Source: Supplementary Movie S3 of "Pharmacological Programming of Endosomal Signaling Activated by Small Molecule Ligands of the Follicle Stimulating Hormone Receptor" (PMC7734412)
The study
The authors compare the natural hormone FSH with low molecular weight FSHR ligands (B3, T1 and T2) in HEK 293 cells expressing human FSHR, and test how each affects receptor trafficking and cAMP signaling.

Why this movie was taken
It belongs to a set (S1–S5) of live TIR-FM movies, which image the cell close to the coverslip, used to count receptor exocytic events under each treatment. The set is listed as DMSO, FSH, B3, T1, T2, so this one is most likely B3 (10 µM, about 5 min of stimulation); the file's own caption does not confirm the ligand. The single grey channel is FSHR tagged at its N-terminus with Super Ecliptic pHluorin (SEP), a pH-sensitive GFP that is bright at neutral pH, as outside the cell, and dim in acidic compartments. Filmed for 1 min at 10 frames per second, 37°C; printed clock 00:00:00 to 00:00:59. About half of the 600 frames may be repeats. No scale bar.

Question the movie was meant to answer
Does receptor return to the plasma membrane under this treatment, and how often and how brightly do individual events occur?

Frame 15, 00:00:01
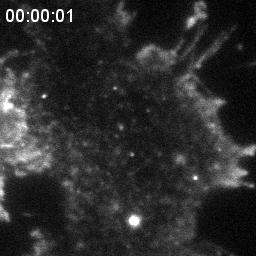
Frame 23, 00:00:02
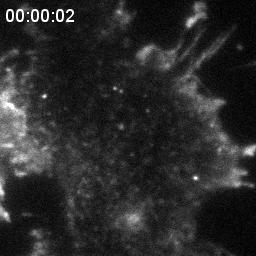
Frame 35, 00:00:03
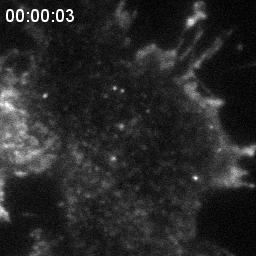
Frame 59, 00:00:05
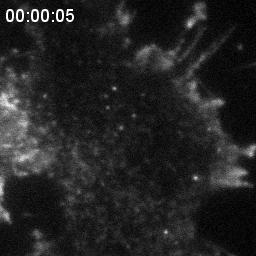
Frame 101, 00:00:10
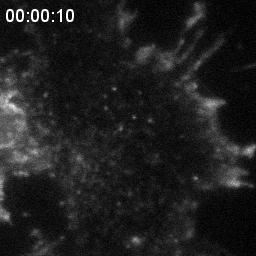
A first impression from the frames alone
A small fusion beside a much larger one, twice: possible pilot-and-follower or compound exocytosis. Seen: near 1 s a small vesicle flashes and disperses in the lower footprint, and the brightest carrier of the movie ignites right beside it within a few tenths of a second. Near 14.5 s two vesicles again fuse side by side within about 0.1 s, one small and brief, the other much brighter and held compact longer. Inference: at about 0.8 events per second, near-coincidence in time is expected several times per minute by chance, but adjacency in space as well should be rarer. One fusion might destabilise a docked neighbour through membrane tension, local Ca2+ or lipids. Alternatively, one tubulovesicular endosome might open at two places. Two cases prove nothing, but this would be an unusual mode of GPCR return.

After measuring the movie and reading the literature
Two near-simultaneous receptor deliveries, probably mostly coincidence
In one cell, two large bursts of receptor returning to the surface each had a smaller burst nearby within about a tenth of a second; the pairs do not touch when they start, and the evidence that one burst provokes the other is weak in this cell and absent in the one other cell with enough events to test.

What could not be shown comes first. The claim that one fusion provokes its neighbour needs more cells and a readout of calcium, tension or lipids; neither exists here. Of the tests that could be run, the hold-out and the T1 comparison came out against it.

When FSH receptors tagged with a pH-sensitive dye return to the surface, each carrier flashes and its receptors spread. In this B3 cell both reported pairs are real (2 of 2). At about 1.3 s a small flash is faint in frame 12 and the movie's brightest starts in frame 13; at about 14.5 s a small and a large flash both start in frame 145. No frames are repeated.

They are near but not touching: 26 and 19 pixels apart, with background between them at onset and a small cloud only 3.3 pixels in half-width. In micrometres this is 2.2-3.0 by Fig. 3A but 1.1-1.4 by Fig. 6C, which shows the same panel with a different bar. Same-site compound exocytosis does not fit.

Is pairing beyond chance? I shuffled event times over fixed positions. In this cell 2-5 pairs were found against 0.5-2.9 expected, p from 0.005 to 0.17 with detection threshold. A stricter null, moving each event by up to 1.5 s, gives 5 against 1.35 at the favourable threshold (p=0.010) but 2 against 0.59 (p=0.11) at the highest. Without the two seed pairs, shuffling gives p=0.33, 0.04, 0.37 and 1.0 over four thresholds, and jitter none below 0.05 (one-frame lag). Two or more pairs arise in 34-72% of shuffles. The T1 cell, the only comparison with power, has 1 pair against 2.1.

Against my reading: at one threshold the full set exceeds chance under both nulls; 3 of the 10 brightest events have a companion (0.73 expected, p=0.035), two of them seeds; and the dimmer event came first in 8 of 11 non-simultaneous pairs in the two cells (p=0.11), so a size order is unproven rather than refuted.

I conclude that chance in a busy zone is the best account, at about 65%. It agrees with neuronal exocytosis being clustered in space yet random in time (PMC11190432). Repeated receptor fusion at one site is known; coupling at a distance would be new, but rests on one cell. The paper maps and measures single events only (Figs 3, 6, S4).

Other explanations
1) Weak local co-triggering by Ca2+, mechanics or lipids, ~15%. For: nominal excess above. Against: threshold-dependent, not in T1. At 2-3 um a lipid cue is too slow for 0.1 s (inference); at the Fig. 6C scale (1.1-1.4 um) a fast lipid cue is not excluded. Not tested: no Ca2+, tension or lipid reporter.
2) One tubulovesicular carrier opening at two places, ~6%. For: an acidic tube would be dark beforehand; the frame-149 pair (10 px) and T1 frames 57-59 (11 px) are close. Against, for the two seed pairs: nothing lights up between members in frames 13 or 145 and the small fades while the large grows. Not tested: no membrane or endosome label.
3) Compound exocytosis in the strict sense (same site), ~2%. Against: two separate sites, 19-26 px apart.
4) Detection bias: hot zone, saturation, bleaching (mean 60 to 21), doubtful members such as 464/465 and 511/513, ~10%.
5) Single carrier imaged twice or repeated frames, ~2%. Against: separate centres and decays; no repeats.

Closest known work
Nearest: PMC11190432, pHusion (opened). VAMP2-pHluorin exocytosis in developing neurons is clustered in space yet random in time. Same: pHluorin fusions, space and time statistics. Differs: neurons, VAMP2, space and time analysed separately. Left as new: a joint space-time look at FSHR carriers, weak and from one cell.
PMC4217495 (opened): a second receptor event at the same location more often than chance. Same: coupled receptor fusions. Differs: neurons, same site, not 19-26 px apart.
PMC6605799 (opened): exocytosis at hotspots beside focal adhesions; explains chance adjacency. Differs: biosynthetic cargo, no pair timing.
PMC11795275 (opened): compound exocytosis in beta-cells at the same site. Differs: secretory granules.
PMC7734412 (source, opened): single events only.

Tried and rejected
Tests the claim needs. Run: shuffled pair count, local-jitter null, hold-out of the seeds, masked T1, power in T1, companion and size-order tests. Came out against or weak: hold-out, T1, high-threshold cuts. Could not be run: more B3 cells, unsaturated and faster imaging, Ca2+ or tension readout, blinded curation. Raw detection in main (1794 candidates) was mostly edge flicker and moving spots, so a spread test, mask and ghost removal were used; not hand-verified event by event. The analysis radius was chosen after seeing the pairs. My earlier statement that size order is simply mixed, and the 2-3 um distances as settled, are withdrawn. Searches for space-time coupling of exocytosis found no direct precedent in the openly licensed set.

